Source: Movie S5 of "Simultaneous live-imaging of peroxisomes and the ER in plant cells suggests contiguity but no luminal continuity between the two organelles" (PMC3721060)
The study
The authors film peroxisomes and ER together in living Arabidopsis thaliana plants carrying fluorescent markers for both, in wild type and in apm1/drp3a mutants, whose peroxisomes divide inefficiently and become abnormally long.

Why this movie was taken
Long peroxisomes offer a larger area than small round ones for comparing the two organelles. These are hypocotyl cells of the apm1-1 mutant, imaged by confocal microscopy. Green is GFP-PTS1, in the peroxisome matrix; red is RFP in the ER lumen, which can include tubules, polygons and spindle-shaped ER bodies. Nothing is labelled in the frames. Left panel: green alone; right panel: green and red merged. Scale bar 10 µm. No clock is printed; the S5 caption gives 160 frames over 10 min, but this file has about 100 distinct frames, so timing is unsure.

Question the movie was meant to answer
How do the shape and position of tubular peroxisomes change over time, and is there any relation to the nearby ER?

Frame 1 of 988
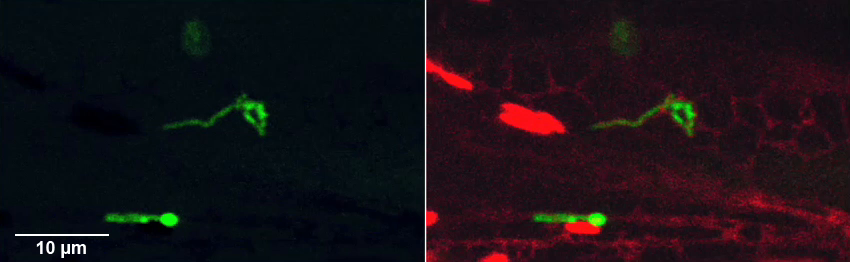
These hypocotyl cells probably hold their organelles in a thin layer of cytoplasm pressed against the wall by a large vacuole. Peroxisomes import enzymes, and here GFP, through the PTS1 signal, while the ER spreads alongside as tubules joined into polygons. In plants generally, myosins move both organelles along actin. A peroxisome normally elongates, constricts, and is cut by dynamin-related proteins such as DRP3A; without efficient DRP3A, apm1 peroxisomes keep elongating. The experiment asks whether these long organelles change shape and position in step with the ER beside them.

Division has clearly lagged behind growth. One peroxisome spans about 11 µm, with a slender tail and a looped, folded end, whereas wild-type ones are typically spheres of about 1 µm. The folded end lies among ER polygons, whose strands come very close to it. A second peroxisome, about 7–8 µm long, is a straight rod with beads and a bright terminal bulb, perhaps a constricted but unsevered intermediate. It abuts a bright RFP-filled structure, probably an ER body like the larger spindle near the first peroxisome's tail. A faint, diffuse GFP patch may be another peroxisome out of focus. Closeness at this resolution does not prove membrane contact, so coordinated movement will be the better test.

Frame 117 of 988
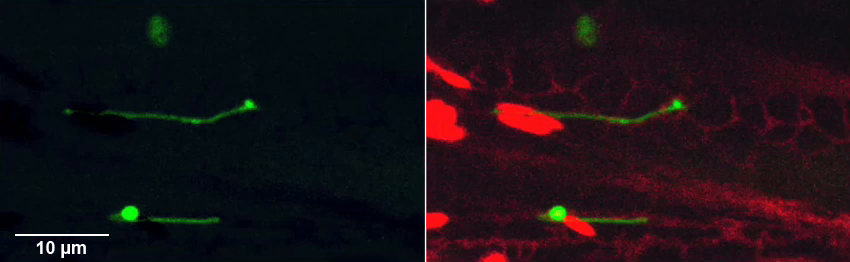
The upper peroxisome is being drawn out along the cell: its thin tail advances about 10 µm while the folded end stays near the same ER polygons and steadily uncoils to a small knob. The span nearly doubles to about 20 µm, so this is mostly stored length paid out, not growth. Probably myosin pulls the tip along actin while the other end is tethered, perhaps at the ER. The tip runs along and past the large ER body, which barely shifts, so the two are not moving as a unit.

The lower peroxisome also seems to pay out stored length, by running around one held end. Its bulb moves back about 4 µm past the tilting ER body while a thin tubule extends a similar distance the opposite way, and the left-behind end shifts less than 1 µm. GFP per unit length in the rod is more than twice that of the new tubule and falls as the tubule lengthens. My constricted, terminal-bulb intermediate now looks weak: a tubule folded back on itself, with the bulb at the end of one limb, fits better, though a sliding swelling or a separate peroxisome remains possible. The dim gap beside the bulb does not prove fission. Another ER body enters against the bulb's direction, arguing against whole-field drift.

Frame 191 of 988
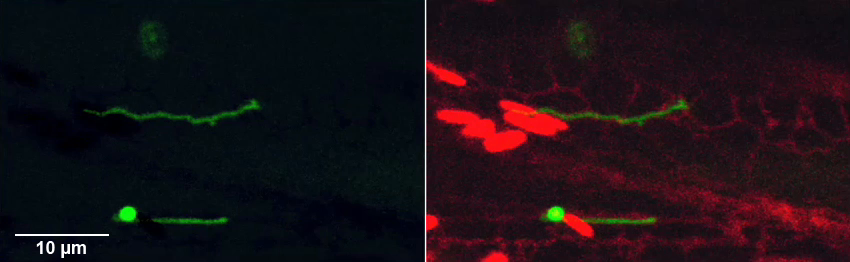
The upper peroxisome stops advancing and partly relaxes. Its leading tip draws back about 2 µm in steps, the straight tubule becomes wavy, and the trailing knob opens into a small, fainter fork. The end-to-end span shrinks only slightly, to about 19 µm, as expected if pulling eased and the slack became bends. Probably motor force or an attachment at the tip was lost, though local pulls at the kinks could also contribute.

A train of three ER bodies streams in and the leader travels about 6–7 µm, roughly the direction of the tip's retreat but much farther, which argues against rigid coupling. What I called one large ER body now looks like two spindles side by side, with the tubule lying in or over the cleft.

The lower rod's far end shifts by about 1 µm back and forth, with its bulb still beside the ER body. ER bodies also leave dark shadows in the GFP channel, so the gap there could be masking rather than division.

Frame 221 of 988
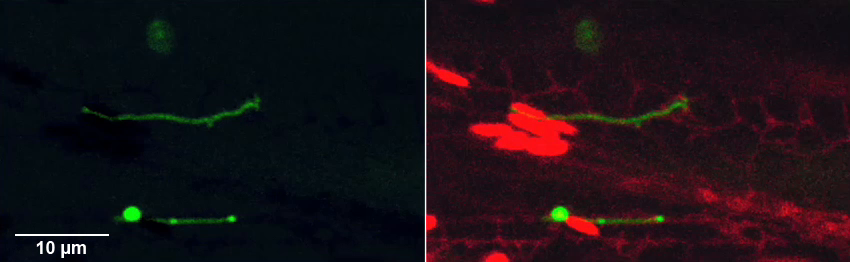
The upper peroxisome is pulled on at more than one point. A stub on its body lengthens into a side branch of about 1.2 µm, bending the tubule at its base as a lateral pull would, then shrinks back. That supports the local pulls suggested earlier, probably a motor or brief attachment, though the branch is clear at only one moment and nothing labels its partner. As it shortens, the tubule straightens and its tip, which had slipped back about 0.8 µm, regains that distance. The forked end holds its place, so it still behaves as if anchored.

The ER body train advances about 3–5 µm and packs alongside the pair, which shifts only about 1 µm. The tip re-extends against this movement, further evidence that it is driven independently of these bodies.

The lower rod dims between two newly bright ends, probably because matrix gathered there. No cut is visible, so this beading may be as reversible as before.

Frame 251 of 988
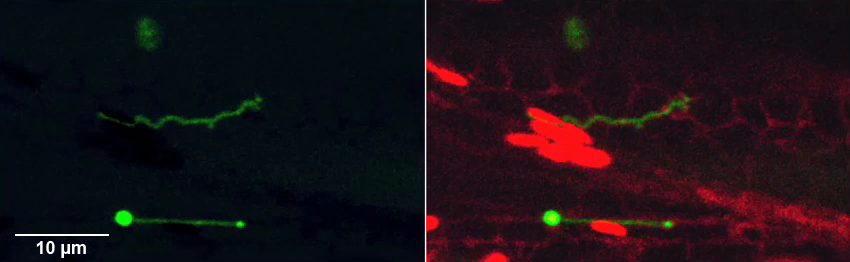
The upper peroxisome's tip now moves with the ER bodies. The whole cluster shifts about 2 µm toward the forked end, and the tip retreats about 1.6 µm in step, its thin segment still lying along the cleft between the paired bodies. The fork stays put, so the tubule folds into sharp bends, deepest beside the cluster, as slack would if one end were carried toward an anchor. My earlier claim that the tip is driven independently is therefore too broad: coupling seems intermittent, probably through entanglement, adhesion or shared streaming. The side branch briefly re-extends at the same place, so that site may be caught repeatedly.

Along the lower rod, an ER body slides nearly 3 µm, with a GFP bead moving just ahead of it before dispersing. Its departure uncovers tubule running to the large bulb, supporting masking rather than fission. The bulb now sits at the tubule's end, the short tail beyond it gone, while the rod's far end advances about 1 µm, suggesting one continuous, stretching organelle.

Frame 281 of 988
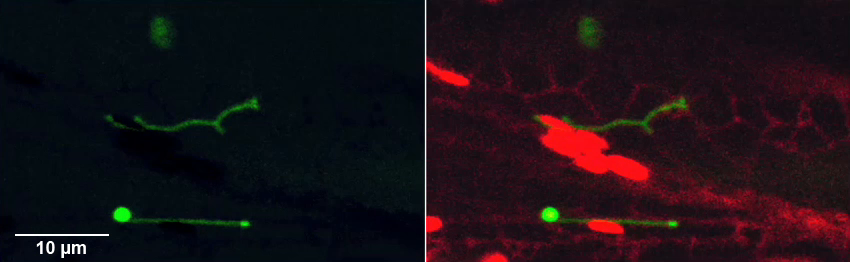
The peroxisome pulled from its side and the streaming ER bodies now mostly go separate ways. The ER body train runs about 4 µm past the pair, which advances only about 1.3 µm; the upper peroxisome's tip retreats about 0.9 µm, staying close to the pair rather than the train. Coupling therefore looks local to the cleft, probably through entanglement or adhesion.

The side branch extends again, to about 1 µm, and its base shifts toward the fork, kinking the tubule into a Y. The waves beside it flatten even though the ends draw closer, so the slack probably passed into this pulled region. What I called the deepest bend beside the cluster may instead be a second side stub. The fork holds its place beside RFP-rich ER junctions, which dim somewhat but remain well above background, so anchoring there stays possible and untested.

The lower rod lengthens by about 0.7 µm past a nearly stationary ER body, while its bulb swings slightly off axis, still attached: stretching without visible division.

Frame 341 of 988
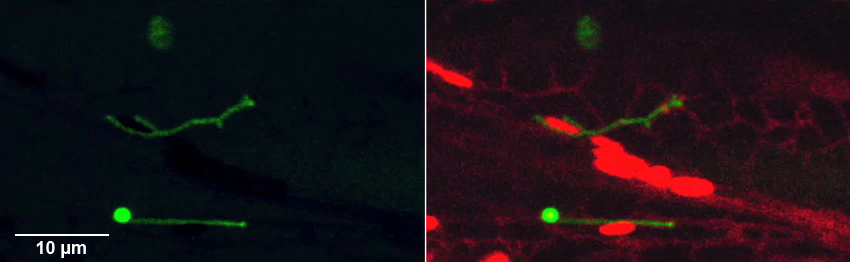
The ER body cluster has broken up, and the upper peroxisome stays with the part left behind. The train runs on another 6–7 µm with what looks like one partner of the pair, while the other spindle stays nearly still between two limbs of the tubule. The peroxisome's tip barely moves, so the coupling is probably to this one body, by cradling or adhesion; shared streaming is a weaker explanation.

The suspected second stub is indeed a branch, now about 2.5 µm long, though the departing bodies may have unmasked part of it. The mid-tubule branch shrinks to about half its length and its Y flattens, as if the sideways pull eased. RFP-rich ER junctions brighten beside the fork and keep their place, so anchoring to the ER there remains possible, but unproven.

The lower rod lengthens by about 1 µm, then abruptly recoils as its end bead dims. Its neighbouring ER body slides 1 µm the opposite way, so these two move independently.

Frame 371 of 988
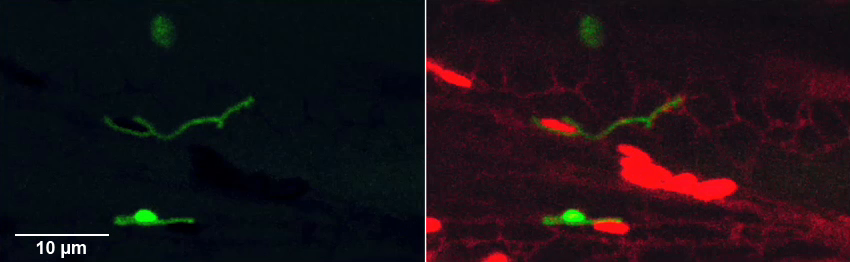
The lower peroxisome collapses lengthwise, from about 14 to 8.5 µm. The end that had been stretching retreats about 5.5 µm, with most of the retreat in two large steps, while the opposite end stays put. Probably its pulling motor or attachment let go and membrane tension drew it in. Its bulb flattens and rides about 2.4 µm along the tubule, leaving behind it a thicker stretch with about twice the GFP per unit length of the thin part. That is what a tubule folding back around the held end would leave, and it would store part of the lost length; the rest probably went into shortening and thickening. A sliding swelling that gathers matrix, or a separate peroxisome pressed against the tubule, would look similar. The neighbouring ER body moves only about 0.6 µm, so it is not driving the recoil.

The ER body train slows, travelling 2.6–2.9 µm and separating from the upper peroxisome. That peroxisome's tip stays around the nearly still spindle, supporting local coupling. Its opposite end loses its fork and tapers but holds its place, so the fork shape is not needed for anchoring.

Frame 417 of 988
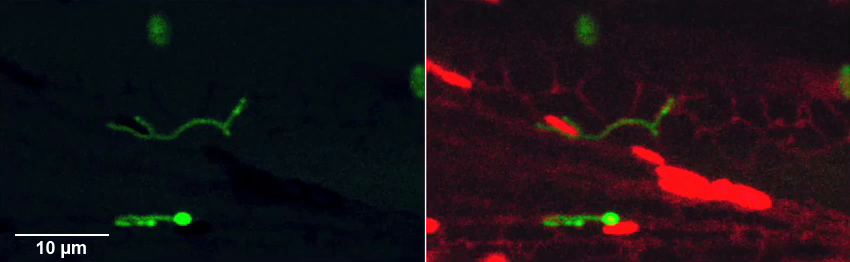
The lower peroxisome repacks its length, apparently through local pulls. Its thin tail retracts about 2 µm, then the bulb slides roughly 4 µm away from the fixed end until it caps the tubule. Behind it lie two parallel, beaded strands, probably the tubule folded back on itself, though a second peroxisome alongside cannot be excluded. No cut is evident. The neighbouring ER body shifts about 1 µm in the bulb's direction, too little to account for the slide.

The upper peroxisome's side branch vanishes, then re-forms near the same site. As it reappears, the formerly forked end draws back about 1 µm and its limb steepens, as expected if the side pull hauled on it. The bright ER junctions beside that end stay where they were, so the tip slips away from the outer one rather than dragging it along. That anchor is therefore yielding rather than rigid, and any hold on that ER junction is loose.

The ER body train's leader advances nearly 4 µm while its rear spindle lags, but the opposite tip stays beside its own spindle, again supporting local coupling.

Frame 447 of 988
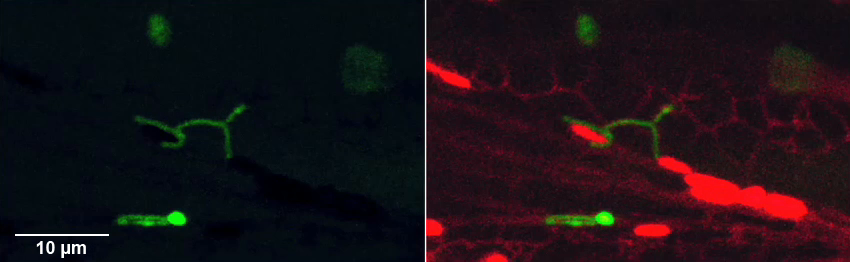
The upper peroxisome shuffles its length between limbs rather than growing. Its side branch near the formerly forked end lengthens steadily from about 1 to 3.7 µm while the middle tubule shortens by a similar amount. The first 2 µm or so form toward the ER body train before its tip reaches the rear spindle, so that body probably did not start the branch; a motor on a crossing actin track, or an unseen ER strand, could. The tip then comes to lie against the spindle's trailing end as the spindle moves off, so adhesion could have helped with the last micrometre.

At the other end, the cradled spindle moves about 3 µm into the crotch between two limbs, and the crotch shifts equally. One limb's tip stays put as that limb stretches, while the other is dragged into a hook around the spindle's nose. This suggests pushing or adhesion, although the train travels about as far, so shared streaming is again possible.

The lower peroxisome's neighbouring ER body leaves by about 3.3 µm, but the bulb slips slightly back, showing no coupling. No tubule is uncovered beyond the bulb, and both strands now reach it, favouring a folded-back hairpin.

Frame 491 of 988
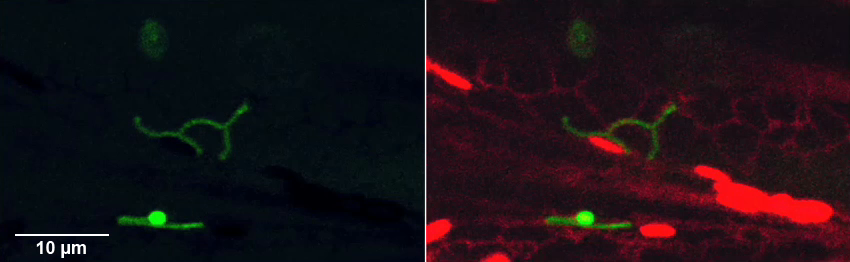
The lower peroxisome's two limbs slide past each other around the held end. The bulb slips about 2 µm back toward that end, and a thin tubule emerges beyond it, then extends roughly 1.6 µm farther toward a nearly stationary ER body. The bulb now sits beside this strand. Opposite movements of bulb and tip about a still point, with more GFP per unit length behind the bulb than in the single strand ahead, are what a hairpin with the bulb capping one limb would give. A second peroxisome sliding alongside is not excluded. The ER body does not move with the tip, so a motor probably pulls it.

In the upper peroxisome, the hooked limb swings open. The cradled spindle advances about 2.2 µm, and the limb's tip moves about 4 µm from behind its nose to just ahead of it, lying along its flank. The crotch hardly moves this time, so the spindle slides along the membrane; loose adhesion or pushing fits better than a fixed tether.

The side branch first leans about 0.6 µm toward the departing ER body train, then swings back as the train's rear spindle travels nearly 4 µm in all. Any link was brief and weak, and the branch keeps most of its length without it.

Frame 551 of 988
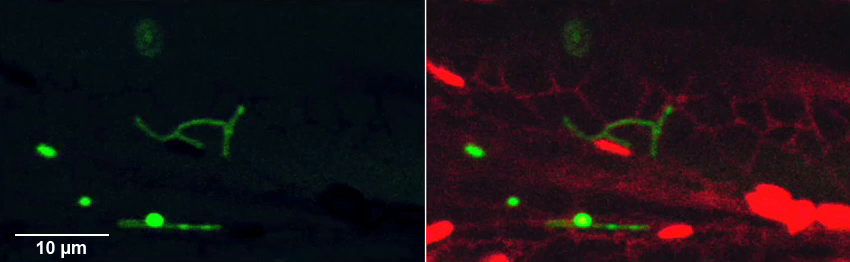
Two small peroxisomes enter and travel far while the long ones stay largely in place. The first covers about 7 µm, most of it in two fast steps, and then parks; the second covers about 2.6 µm, with no ER body beside them. Probably myosin moves them along actin. Their near-normal size suggests that division in this mutant is inefficient rather than absent.

The lower peroxisome's tubule first retracts about 1.3 µm, then extends roughly 3 µm as the ER body ahead moves about 2.3 µm the same way. This is the pair's first clear co-movement, perhaps on a shared track; a gap remains. The fixed end holds while the doubled strands become one dimmer, beaded strand and the bulb slips back, so folded length was probably paid out. That again fits a hairpin, though two peroxisomes sliding past each other would look similar.

The upper peroxisome's formerly forked end draws in about 0.7 µm and lines up with the side branch. Its spindle, still in the crotch, advances only about 0.8 µm. The train's rear spindle catches up and packs alongside.

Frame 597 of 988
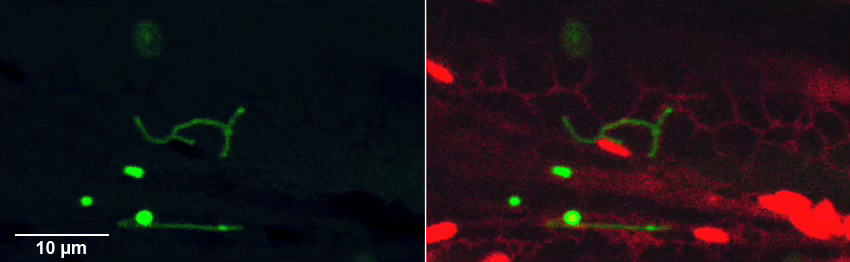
Movement is mostly confined to some of the organelles below the upper peroxisome. One small peroxisome runs about 9.5 µm and speeds up along the way, while the second stays parked nearby. Bulk flow should have carried both, so selective transport, probably myosin on actin, fits better.

The lower peroxisome stretches from about 11 to 13 µm. Its tip first keeps pace with the ER body ahead, then falls behind as that body travels about 4 µm in all. The widening gap argues against a firm link and favours a shared track with separate pulls. The tubule dims as it lengthens and its beads give way to a single one near the tip, while the bulb slides about 1 µm back toward the fixed end; no cut is visible.

The upper peroxisome keeps its overall shape beside largely stable ER polygons. Only the limb along the spindle clearly shortens, by about 1 µm, although the spindle stays still. So this limb can retract without the ER body moving, again suggesting loose contact rather than a fixed tether.

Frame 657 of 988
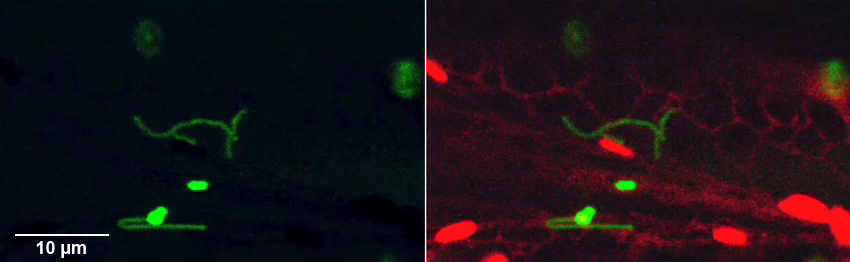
The lower peroxisome recoils onto itself and exposes the fold I had only inferred. Its free tip holds briefly, then draws back about 4 µm, mostly in one fast phase, while the ER body ahead moves about 1.9 µm the other way, so that body is not pulling it. A clear U-bend now joins two parallel strands at the fixed end, strongly supporting the hairpin, with the bulb about 1.3 µm farther along the shorter limb. The limb's gain recovers only part of the lost length, so some tubule probably contracted or thickened as tension fell.

The rounder small peroxisome starts moving as the recoil begins, then stays against the bulb, shifting from one flank to the other. Cause, coincidence and tethering cannot be separated, and contact does not show fusion. The rod-shaped one creeps, then speeds up, covering about 7 µm while pivoting, probably on actin.

The upper peroxisome and its cradled spindle barely shift beside persisting ER polygons, so this activity is local rather than cell-wide.

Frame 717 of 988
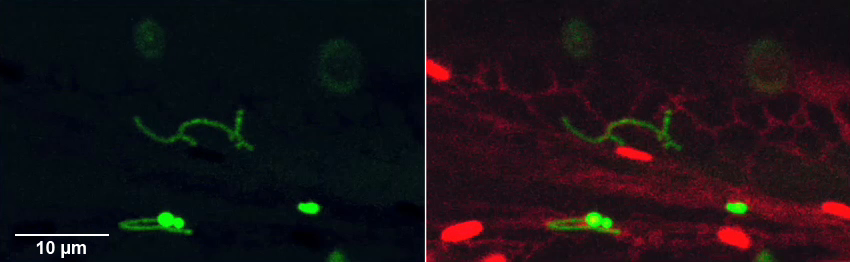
The lower peroxisome behaves like a rope running around a peg. Its free tip extends about 1 µm while the bulb slips slightly toward the fixed U-bend, then the tip retreats about 2.5 µm as the bulb advances nearly 2 µm. This reciprocity strengthens the hairpin reading. The strands bow apart as if tension eased, while the ER body ahead barely moves. The rounder peroxisome travels around the bulb but remains separate, so there is contact without visible fusion.

The rod-shaped peroxisome runs about 12 µm along a diffuse, RFP-rich strand, while a blurred peroxisome, perhaps at another depth, travels the opposite way. Selective transport on actin still fits better than bulk flow.

In the upper peroxisome, the side branch briefly appears double, curls, and re-extends with its tip displaced about 2.5 µm, suggesting shifting pulls. The cradled spindle slides about 2 µm late on, yet the adjoining limb's tip stays put, again favouring loose contact over a fixed tether.

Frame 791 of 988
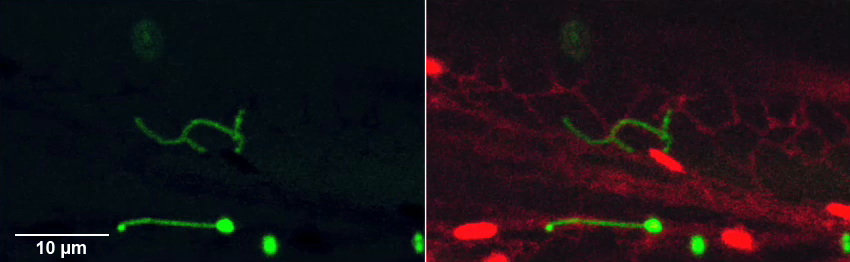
The lower peroxisome unfolds from its hairpin. Its free tip retreats about 7 µm toward the fixed U-bend while the bulb advances about 6 µm, until the two parallel strands become one straight, 11 µm tubule with a bead at the old bend. These matched movements around a stationary point nearly conserve length, so a single folded organelle is now much the best reading. Probably a motor pulls the bulb end along actin while the bend is held.

The rounder peroxisome leaves the bulb early and runs over 25 µm, far outpacing it and passing an ER body, so their contact was temporary. Another peroxisome, previously blurred, appears to travel about 12 µm the opposite way, then reverse about 5 µm, which favours switching between actin tracks over bulk flow.

The upper peroxisome's cradled spindle slides about 3.5 µm, mostly late, leaving the adjoining limb behind, so their coupling was temporary. The side branch shortens before the spindle reaches it and then bends toward it; meanwhile the neighbouring limb stays beside the ER polygons.

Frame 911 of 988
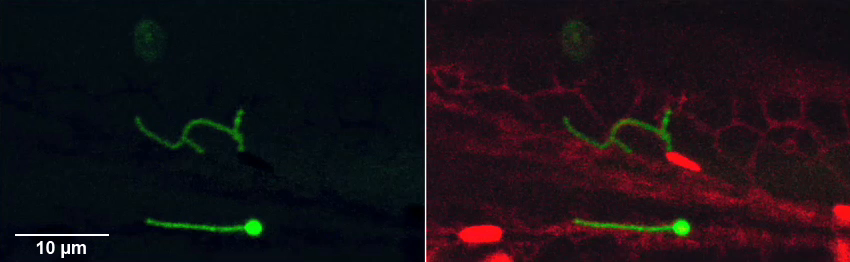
The lower peroxisome's held end finally lets go. Its bulb advances about 1.2 µm, falls back about as far, then pulls ahead again while the old bend hardly moves, stretching the tubule from about 11 to 12.3 µm. The bead at the held end fades, then that end jumps forward about 2.6 µm and the length returns to about 11 µm. Probably a motor pulling at the bulb end overcame the attachment. The trailing end follows the bulb without separating, further supporting a single organelle.

The peroxisome that had just reversed direction overlaps an ER body and travels about 3 µm alongside it before outpacing it, so they were probably passing on a shared route. The rounder one that left the bulb has already reached the edge of the view.

The upper peroxisome keeps its shape while nearby ER polygons remodel. Its spindle slides nearly 2 µm past the side branch's lower tip, then halts and later tilts with its trailing end still at that tip. Adhesion there is possible, but the limb is not drawn out, so the spindle may simply have parked.

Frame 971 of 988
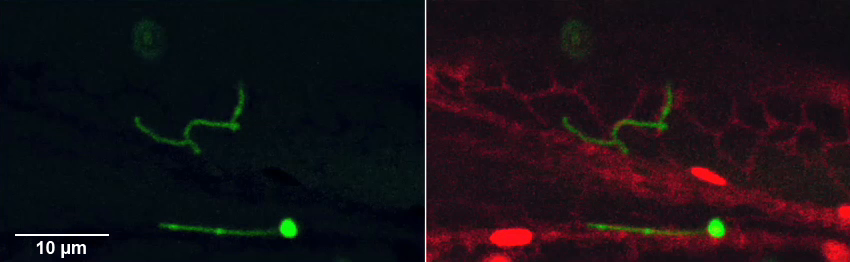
The lower peroxisome is stretched again, from about 11 to 13.5 µm. Its bulb, nearly still at first, advances about 3.7 µm while the trailing end follows by only about 1.3 µm. The tubule dims, most of all next to the bulb, and breaks into beads, as expected if a limited membrane and matrix are drawn thin under a pull, probably from a motor at the bulb end. No cut is visible, and earlier beading reversed. An ER body behind it travels about 3 µm the same way but starts earlier and pauses, suggesting a shared route rather than a link.

The upper peroxisome's spindle leaves by about 3 µm. The limb that touched it is not dragged along: it retracts about 2.4 µm the opposite way as the limb reaching toward the ER polygons lengthens by nearly 2 µm. Length was probably passed across the junction. The spindle may have briefly held that tip, or the opposing pull simply coincided with its departure; either way, firm tethering is unlikely. The far end stays put.

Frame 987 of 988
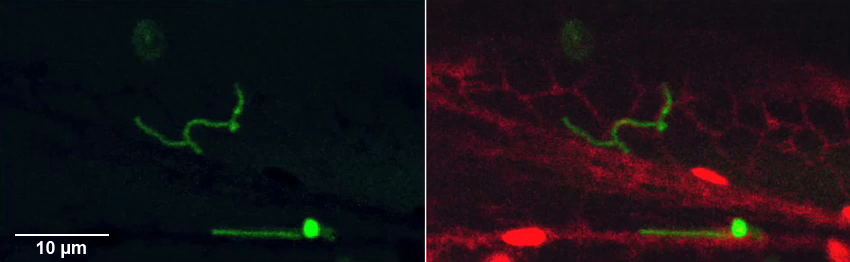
The lower peroxisome releases its stretch in one recorded step: its trailing end jumps about 5.6 µm while its bulb advances only about 2.4 µm. The attachment behind probably gave way, letting membrane tension haul the tubule forward. Its beads disappear as the tubule becomes even, so the beading was again reversible strain rather than division. Faint GFP now extends about 2 µm beyond the bulb, which sits slightly off the tubule's axis. If this is the same tubule, it slid past the bulb and much of its length is conserved. The bulb could therefore be a sliding swelling, or a separate peroxisome riding alongside, so my placing of the motor at the bulb end is less certain.

The ER body behind moves only about 1.4 µm, so it did not push the tubule. The upper peroxisome barely changes beside its ER polygons. Overall, contacts with ER bodies look local and temporary; a lasting link to ER tubules remains possible but unproven.

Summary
Peroxisomes that divide inefficiently in apm1-1 become long tubules, which are probably pulled by myosin on actin and held at scattered attachments, though neither was labelled. Times are frame labels because the true interval is uncertain; the file holds 67 distinct images.

The upper peroxisome unfolded from about 11 to 20 µm (1–117), partly relaxed (191), then became a branched tubule that shuffled length among its limbs (221–491). Its formerly folded end stayed near ER polygons, yielding somewhat. ER bodies streamed past, and one was cradled between two limbs (341–491) before sliding away (717–971).

The lower peroxisome pivoted for most of the movie on one held point, which shifted less than 2 µm (1–881). It stretched, recoiled from about 14 to 8.5 µm (371), and ran to and fro as a hairpin (clear at 657–717). It then unfolded around the held bend (791), broke free (911), stretched again (971) and recoiled (987). Small peroxisomes ran up to 25 µm (551–791) while the long ones mostly stayed put, favouring selective transport over bulk flow. I saw no unambiguous fission.

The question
The movie answers the first half clearly and the ER half only partly. Tubular peroxisomes stretch, recoil, fold, branch and slide, often with one site held while another moves (1–117, 371, 657–791, 971–987). Much of the shape change redistributes existing length: wherever ER bodies did not mask it, the upper peroxisome's contour stayed at about 17–20 µm once unfolded.

Contact with ER bodies is local and temporary: a tip or crotch moved with a spindle (251, 447), but spindles also slid past or left without dragging the limb along (491, 717, 971). The upper peroxisome's formerly folded end stayed close to two RFP-rich ER junctions that hardly moved, consistent with anchoring nearby. Yet its tip slipped about 1 µm away from one (417) and later extended past both (971), so a firm hold on either is unlikely. RFP directly along the thin limbs cannot be read, because the GFP there gives a false signal of similar size. Proximity at this resolution cannot prove tethering, and actin could guide both organelles.

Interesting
1. The bright bulb and the free tip of the lower peroxisome moved in opposite directions around the held end (71–131, 477–701), with extra GFP per unit length between bulb and bend. The bulb is therefore probably the swollen end of one limb of a folded tubule. I am fairly sure of the fold, less so that the bulb is continuous with it, since faint GFP passed beyond it at 987. Photobleaching the bulb, or photoactivating matrix GFP in it, would test continuity, with a membrane marker to show the boundary.

2. Beading appeared under stretch and vanished on recoil (971–987), and earlier beads also dispersed. Tension may thin the tubule and create reversible constrictions, perhaps sites where division machinery could act. I am fairly sure of the reversibility, less so of tension as the cause. Laser-severing the tubule, disrupting actin, and imaging PEX11 and DRP3 proteins with and without restored DRP3A would test this.

3. A side branch formed repeatedly near one site on the upper peroxisome (221–447), and limbs later traded length (971). That site could hold a persistent motor or tether. I am moderately sure of the recurrence, unsure of its cause. Imaging labelled actin, myosin XI and ER tubules in three dimensions, then inhibiting myosin, would distinguish these.

